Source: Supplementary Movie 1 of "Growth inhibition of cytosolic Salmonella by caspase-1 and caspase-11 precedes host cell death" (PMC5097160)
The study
The authors infect cultured mouse cells with Salmonella Typhimurium and follow single cells over time, to study how bacterial load and host cell death relate to each other and whether the inflammatory proteases caspase-1 and caspase-11 affect them.

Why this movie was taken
It shows unmodified host cells with wild-type bacteria, for comparison with other movies using a mutant bacterium or caspase-deficient cells. The cells are immortalized bone-marrow-derived macrophages from C57BL/6 (wild-type) mice. Bacteria express GFP (green). Propidium iodide (red) is in the medium; it cannot cross an intact membrane, so it labels cells whose plasma membrane has become leaky. The grey image appears to be transmitted light. Single panel, confocal, 40x objective, one image every 15 min. The clock at top left reads hours:minutes after bacterial uptake, from 02:00 to 12:00. Gentamicin is in the medium to kill bacteria outside cells. No scale bar is visible.

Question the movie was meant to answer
What happens over time to the bacterial load in individual macrophages and to the membrane integrity of those cells?

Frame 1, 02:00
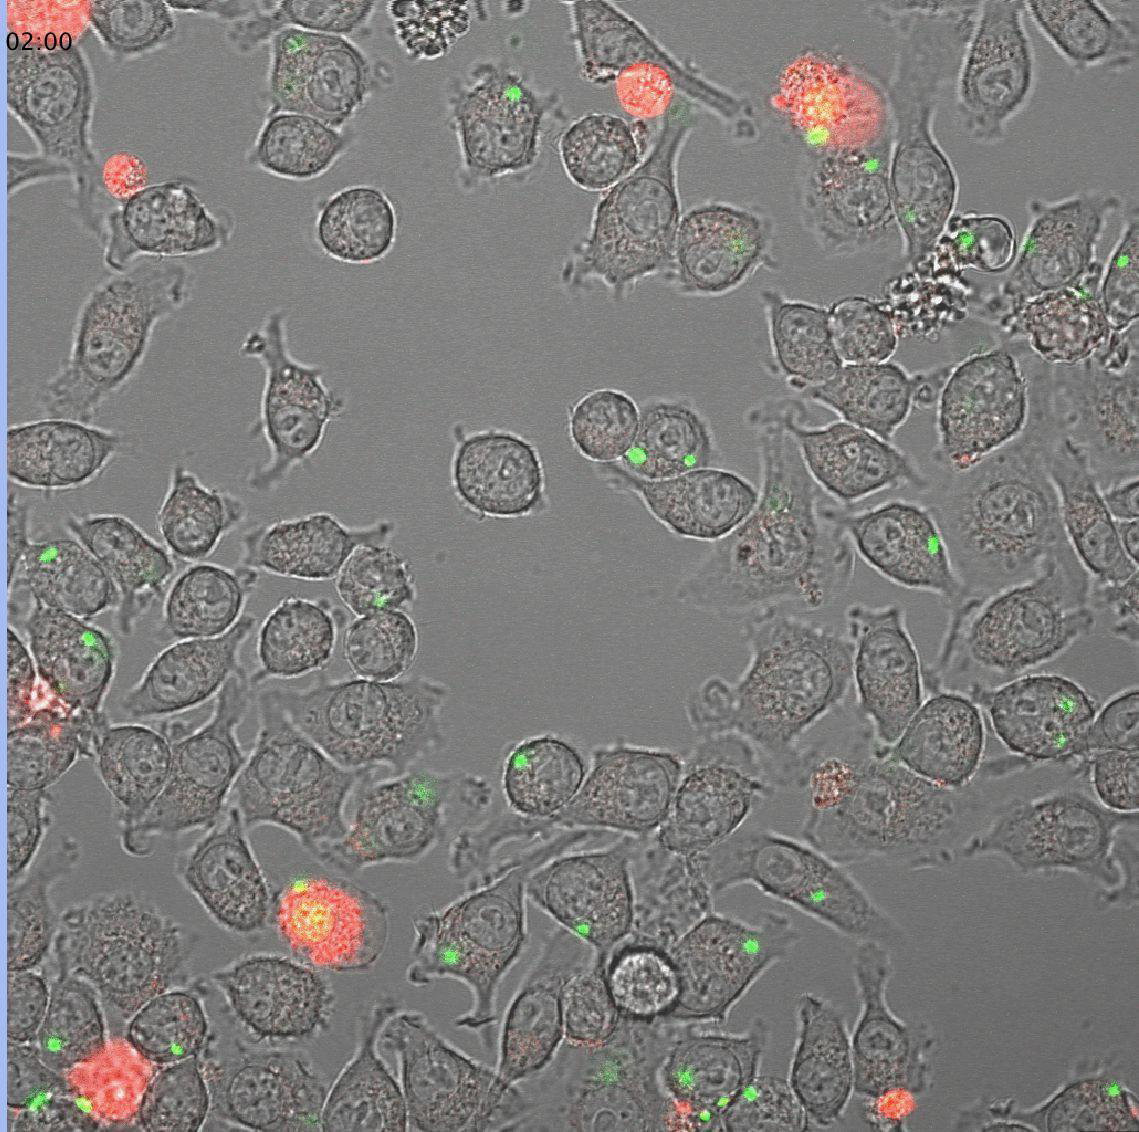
Macrophages engulf Salmonella into phagosomes, which in other work the bacterium remodels with secreted effectors into a vacuole where it can survive or replicate. The host can counter by killing the bacteria or by dying itself: caspase-1, activated by inflammasomes that sense products such as flagellin, and caspase-11, which senses cytosolic LPS, cleave gasdermin D, whose pores permeabilize the plasma membrane. Here GFP reports each cell's bacterial load, and propidium iodide reports membrane failure as it enters and binds nucleic acids. Gentamicin limits growth outside cells, so rising GFP within a cell should mainly mean intracellular replication. The movie tests whether load rises before the membrane fails, and what then becomes of the bacteria.

At two hours infection is uneven and loads are low. Most macrophages are intact, with clear nuclei and spread or rounded bodies; a minority hold one or a few compact GFP spots, too small to count bacteria reliably. A few cells are already permeable. The one in the close-up has a strongly labelled nucleus and cytoplasm, a pale membrane balloon on one side and a GFP spot at its edge, consistent with early pyroptosis, though its death was not filmed. Small propidium-positive bodies without evident GFP are probably older dead cells or fragments, so not every death need reflect infection.

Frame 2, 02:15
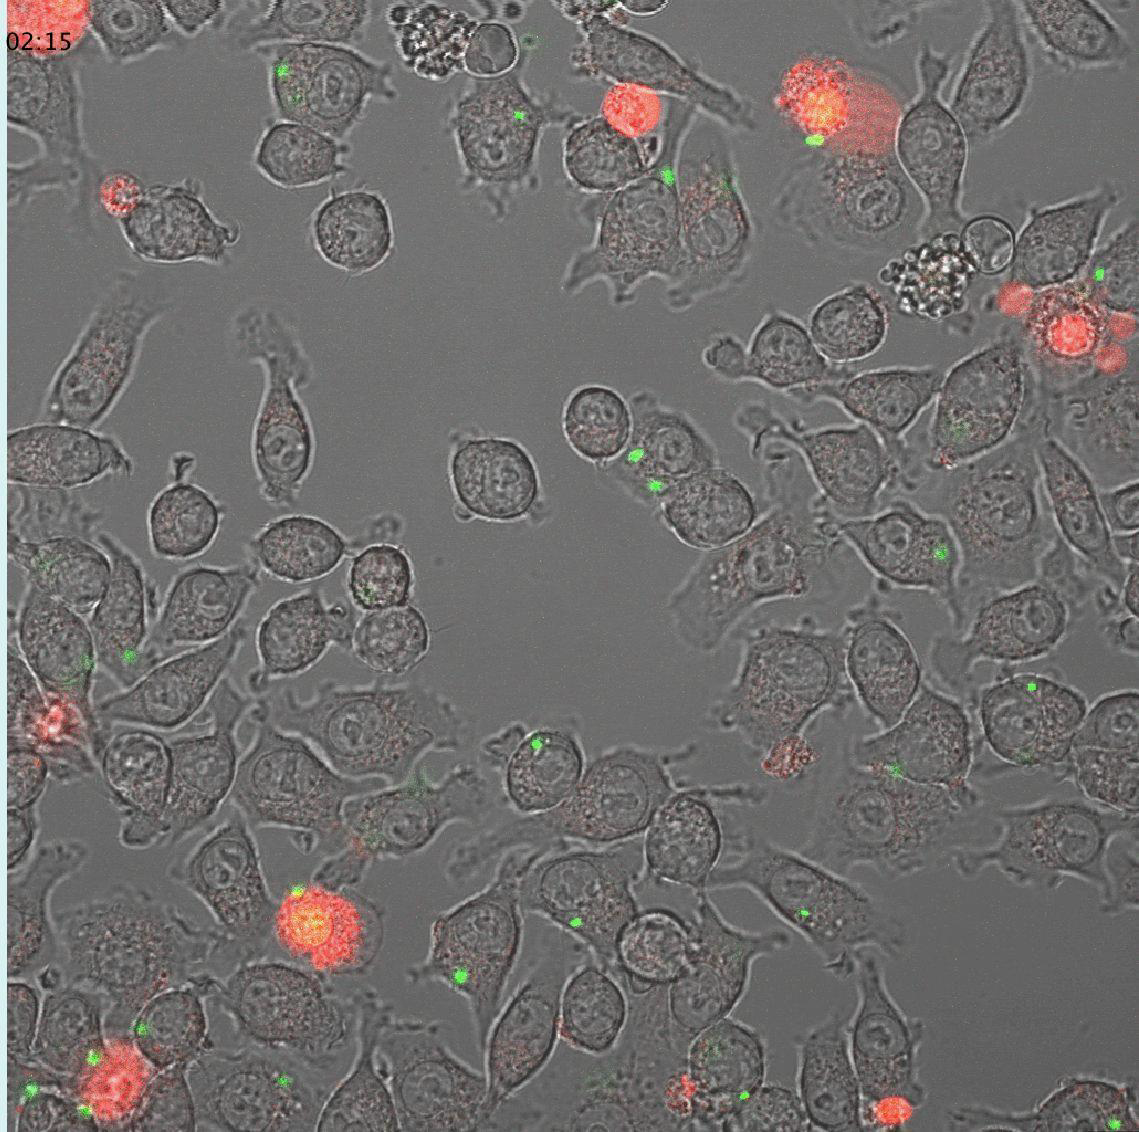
One macrophage lost membrane integrity within this 15-minute interval, the first death caught on film. At 02:00 it was already rounded and coarsely granular but excluded propidium iodide. Now its nucleus labels brightly, and several fainter, smooth balloons surround it, as expected if dye enters and binds DNA most strongly while the weakened membrane swells outward. In other work, gasdermin D pores produce this swelling, so caspase-1-driven pyroptosis is plausible; a cell already dying by apoptosis that then ruptured is not excluded. Only weak GFP lay at its edge beforehand, and the nearby bright spot probably belongs to its neighbour, so heavy bacterial load did not visibly precede this rupture.

Close by, a cell or remnant broken into clustered blebs still excludes the dye, more like apoptosis, so deaths here may differ in kind. Surviving macrophages crawl and change shape, and their GFP spots remain small, with no clear growth yet.

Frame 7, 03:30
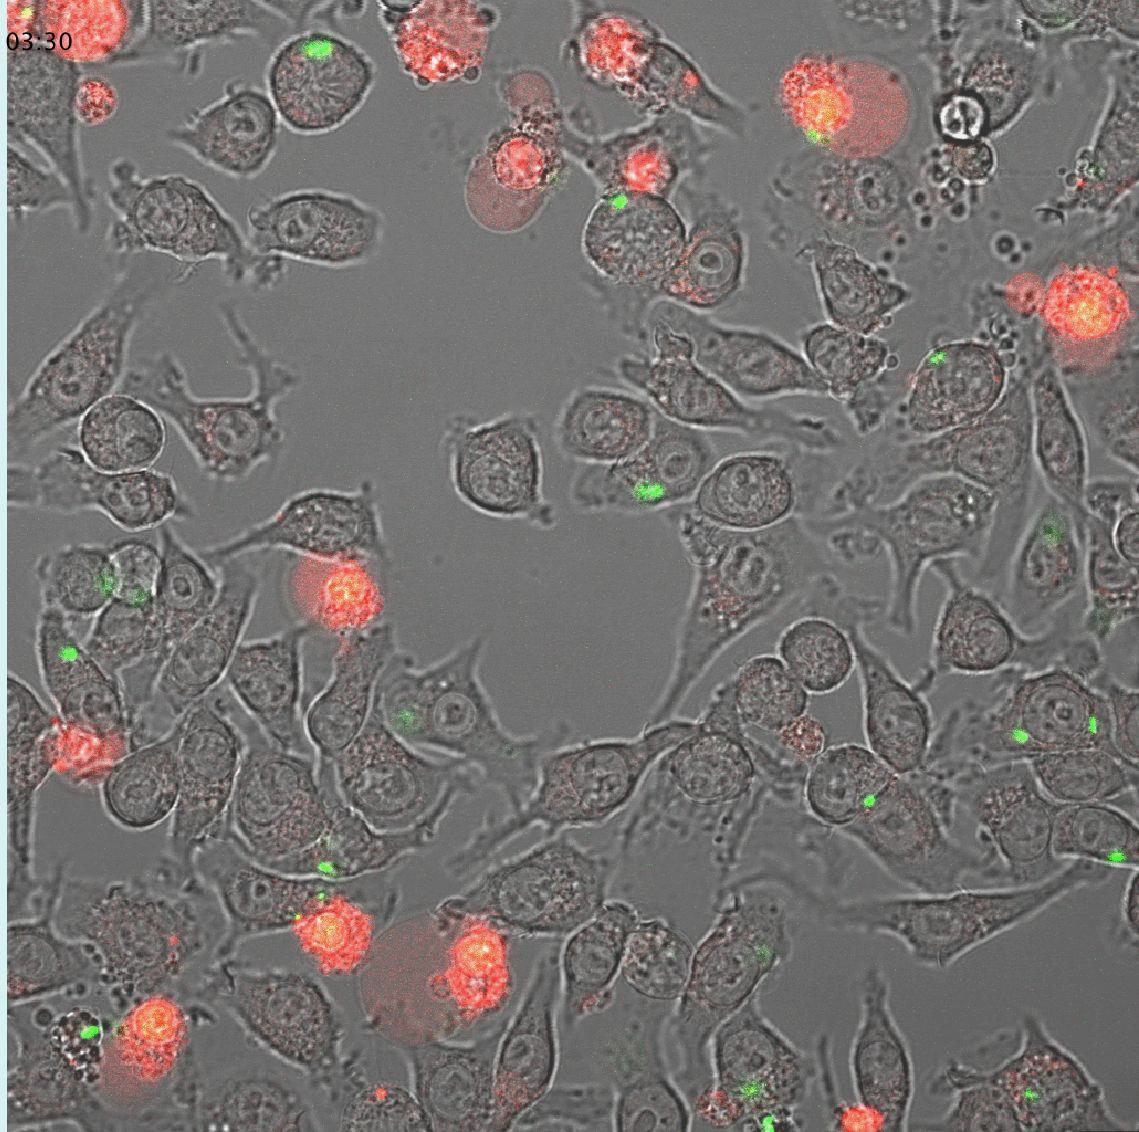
Macrophages are now dying in succession, and lysis can follow a light bacterial load. One cell with a single GFP spot was spread at 02:15, rounded and granular yet impermeable at 02:45, and by 03:00 had a propidium-bright nucleus and a huge dilute balloon. A second cell with one or two GFP spots, at the lower left, followed the same course: intact at 02:30, granular at 02:45, bright nucleus by 03:00, balloon by 03:15. Membrane failure with swelling in recently intact cells fits gasdermin D pores admitting dye and water, probably through caspase-1 pyroptosis, though the movie cannot identify the protease. A third cell labelled dimly at 02:30 and fully by 02:45; another ruptured between 03:15 and 03:30.

Other macrophages die differently. Beside the lower-left cell, one broke into dye-excluding blebs by 02:30 with GFP spots still among them, more like apoptosis, and another largely scattered into fragments with little label. A blebbed cell near the top became permeable by 03:30, plausibly secondary necrosis.

In survivors, some GFP patches are larger, notably in a rounded cell whose nuclear outline has gone, possibly in mitosis. Replication is possible, but rounding or clustering of vacuoles could also concentrate the signal; two spots in one cell simply came together.

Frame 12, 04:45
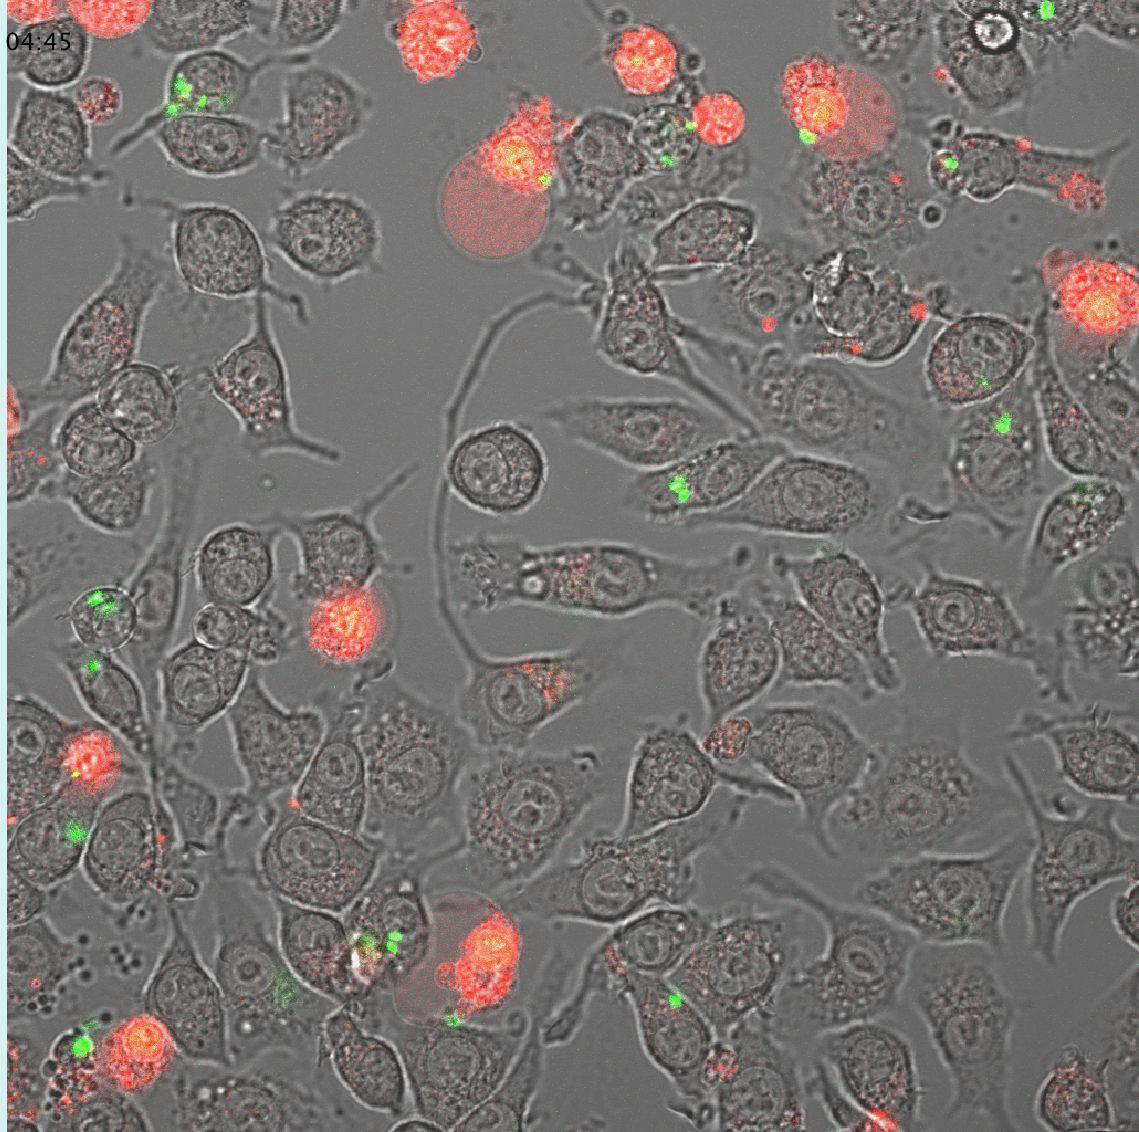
The early wave of macrophage lysis has paused: the total propidium-labelled area more than doubled between 02:00 and 03:45, has stayed level since, and I can assign no fresh rupture. A corpse in the left cluster turned refractile and lost its label between 03:30 and 03:45; the labelled body with a small GFP spot that stands at the same place at 04:45 is more likely that corpse returning to view than a new death. Beside the large ballooned remnant, an infected macrophage presses on a permeable corpse, which compacts and by 04:45 leaves only refractile debris against that cell. Efferocytosis is possible, but a corpse pushed or lifted by a living neighbour would look the same, so loss of dye alone does not show digestion.

The rounded, GFP-bearing cell was indeed in mitosis: it had divided by 04:00. One daughter kept the visible bacteria, now in several separate spots, while the other shows none, so division itself can change per-cell load. One macrophage with faint GFP crawled across the cell-free gap, trailing an unretracted tail, so light infection need not block motility.

Some GFP clusters look larger or more numerous, which fits modest replication, but spots separate, regroup and leave focus, so general growth is not yet clear.

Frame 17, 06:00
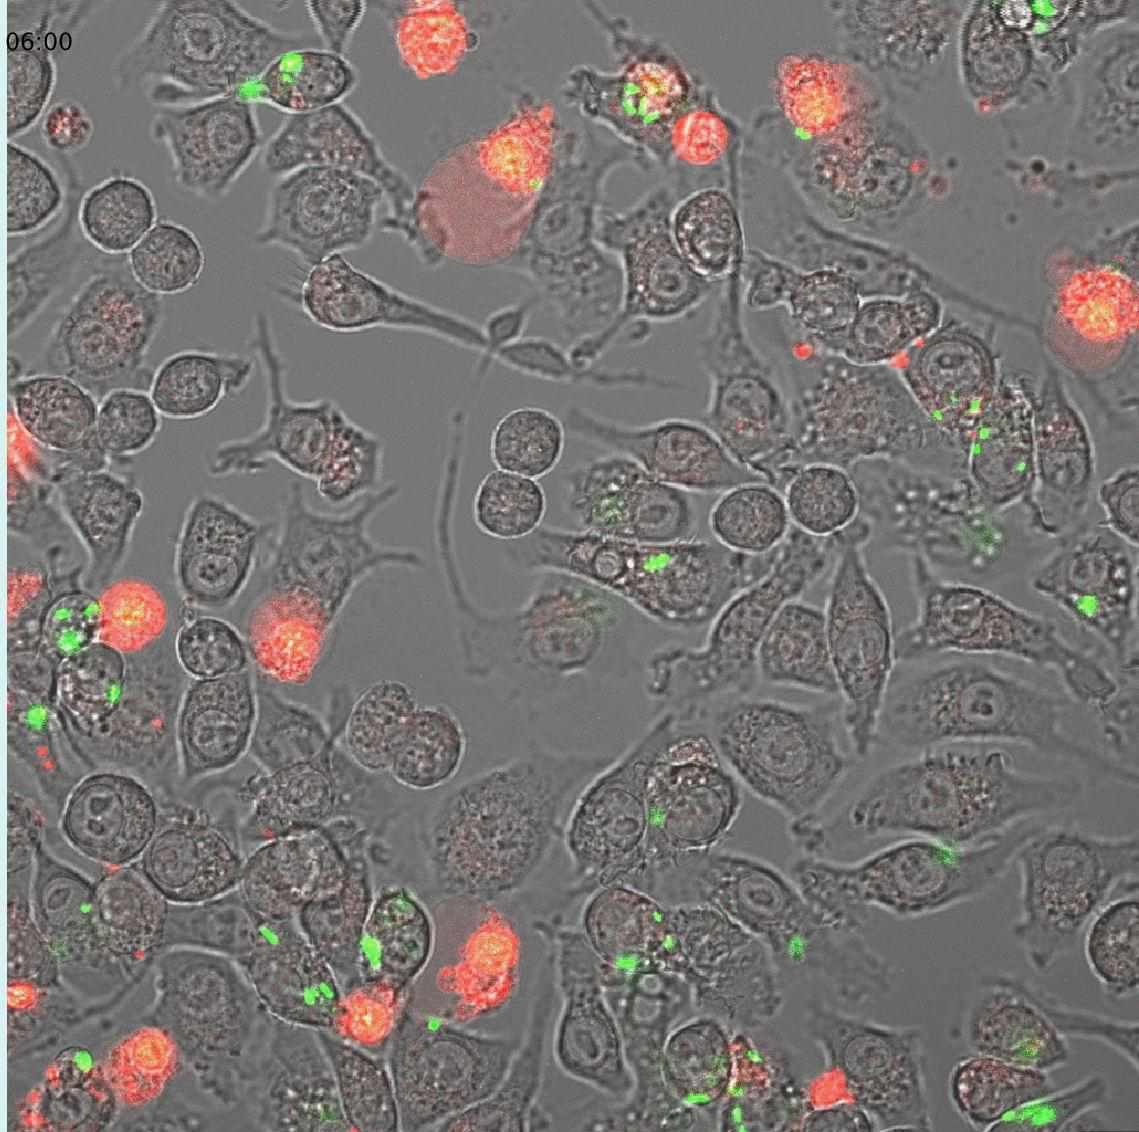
Bacterial load is now probably rising inside a subset of intact macrophages. The infected cell touching a corpse beside the large ballooned remnant keeps excluding propidium while its few GFP spots become larger, more numerous patches, and several other living cells also carry more signal; over the whole field the GFP-positive area about doubles between 04:45 and 06:00. Intracellular replication is the likely cause, although focus and spot rearrangement still blur the rate. By contrast, small GFP spots at the edges of the older ballooned corpses barely change, perhaps because gentamicin can reach bacteria once the membrane is open; persistent GFP does not prove they are alive.

I see no clear new burst of lysis. Instead, several macrophages without visible bacteria divide, including the rounded central cell, split by 05:45, so uninfected cells are replenishing the population.

Propidium-labelled material reappears against the same infected macrophage by 05:00, and a corpse in the left cluster similarly brightens and fades. Neighbours are probably pushing or lifting these corpses out of focus rather than digesting them.

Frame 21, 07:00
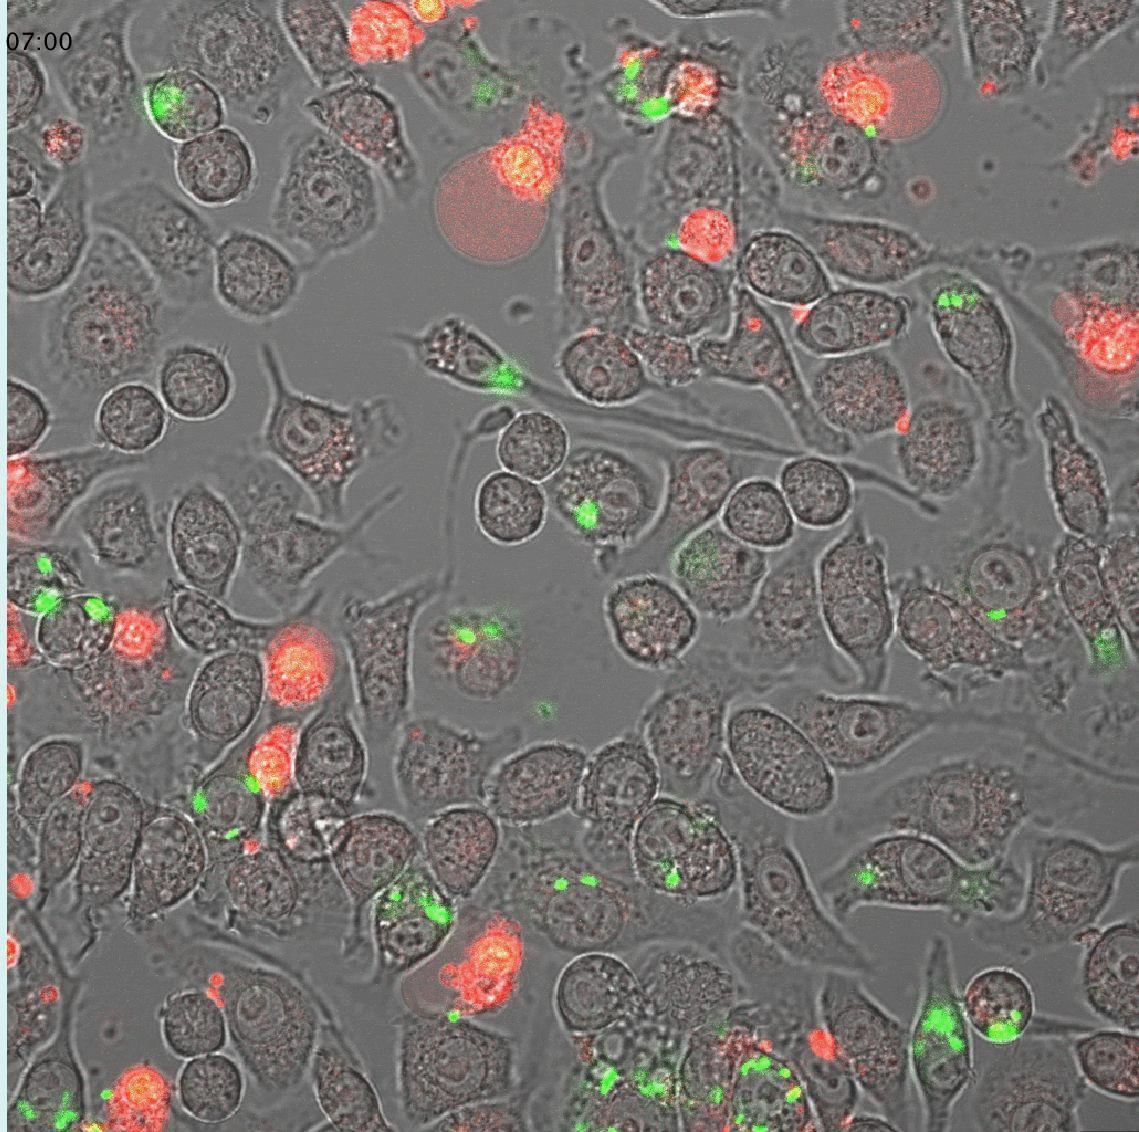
Bacteria probably continue to replicate in a subset of macrophages that keep their membranes intact. The infected macrophage attached to a corpse near the top carries larger GFP patches than at 06:00, and a spindle-shaped cell now has bacteria at both ends; both exclude propidium. I see no clear new lysis, so rising load does not trigger immediate rupture in these hosts. GFP still fluctuates: a bright patch in one central cell almost disappears as the cell rounds, more likely by leaving focus than by rapid killing.

Infection need not stop crawling either. A granular, GFP-bearing macrophage crosses much of the cell-free gap by about 06:45, with bacteria near one end.

Living macrophages also displace dead neighbours. One small corpse appears to travel with an infected cell, dims at 06:45, then is bright again, which further weakens dye loss as evidence of digestion. Whether it is being engulfed or just dragged remains unclear.

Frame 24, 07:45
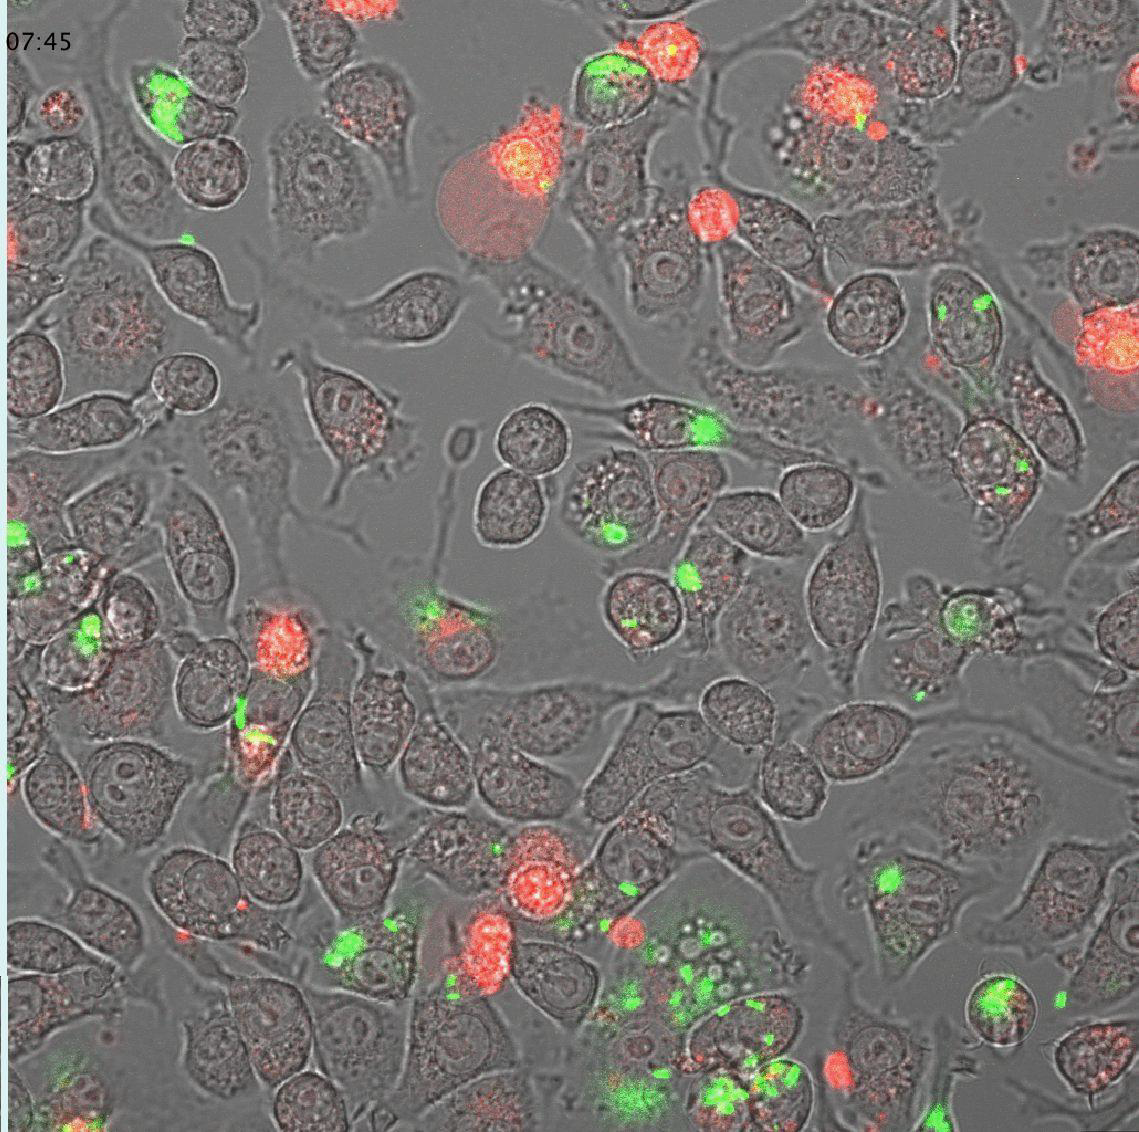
Salmonella load is now climbing clearly in several macrophages that keep their membranes intact. A GFP-bearing cell near the top left gains a much larger bacterial mass between 07:00 and 07:45, and the infected cells in the crowded lower group hold many separate rods. The increase persists across several images, so intracellular replication explains it better than focus alone. Beside them, a macrophage that has held pale vacuoles since about 05:30 still excludes propidium as GFP gathers around them; the vacuoles could be swollen Salmonella-containing compartments or general stress.

Lysis has also resumed. Next to the ballooned corpse, a rounded, granular cell labels faintly at 07:30 and its nucleus strongly by 07:45. At 07:15 the same place held an unlabelled, granular macrophage with two or three GFP-bright rods or clumps, so the host was probably lightly infected, though crowding prevents certainty. Entry within about 15 minutes fits pyroptosis without proving it.

Another corpse dims by 07:15, becomes refractile and then overlaps the outline of an infected neighbour. Propidium partly returns by 07:45, so displacement above or below that cell is at least as likely as engulfment.

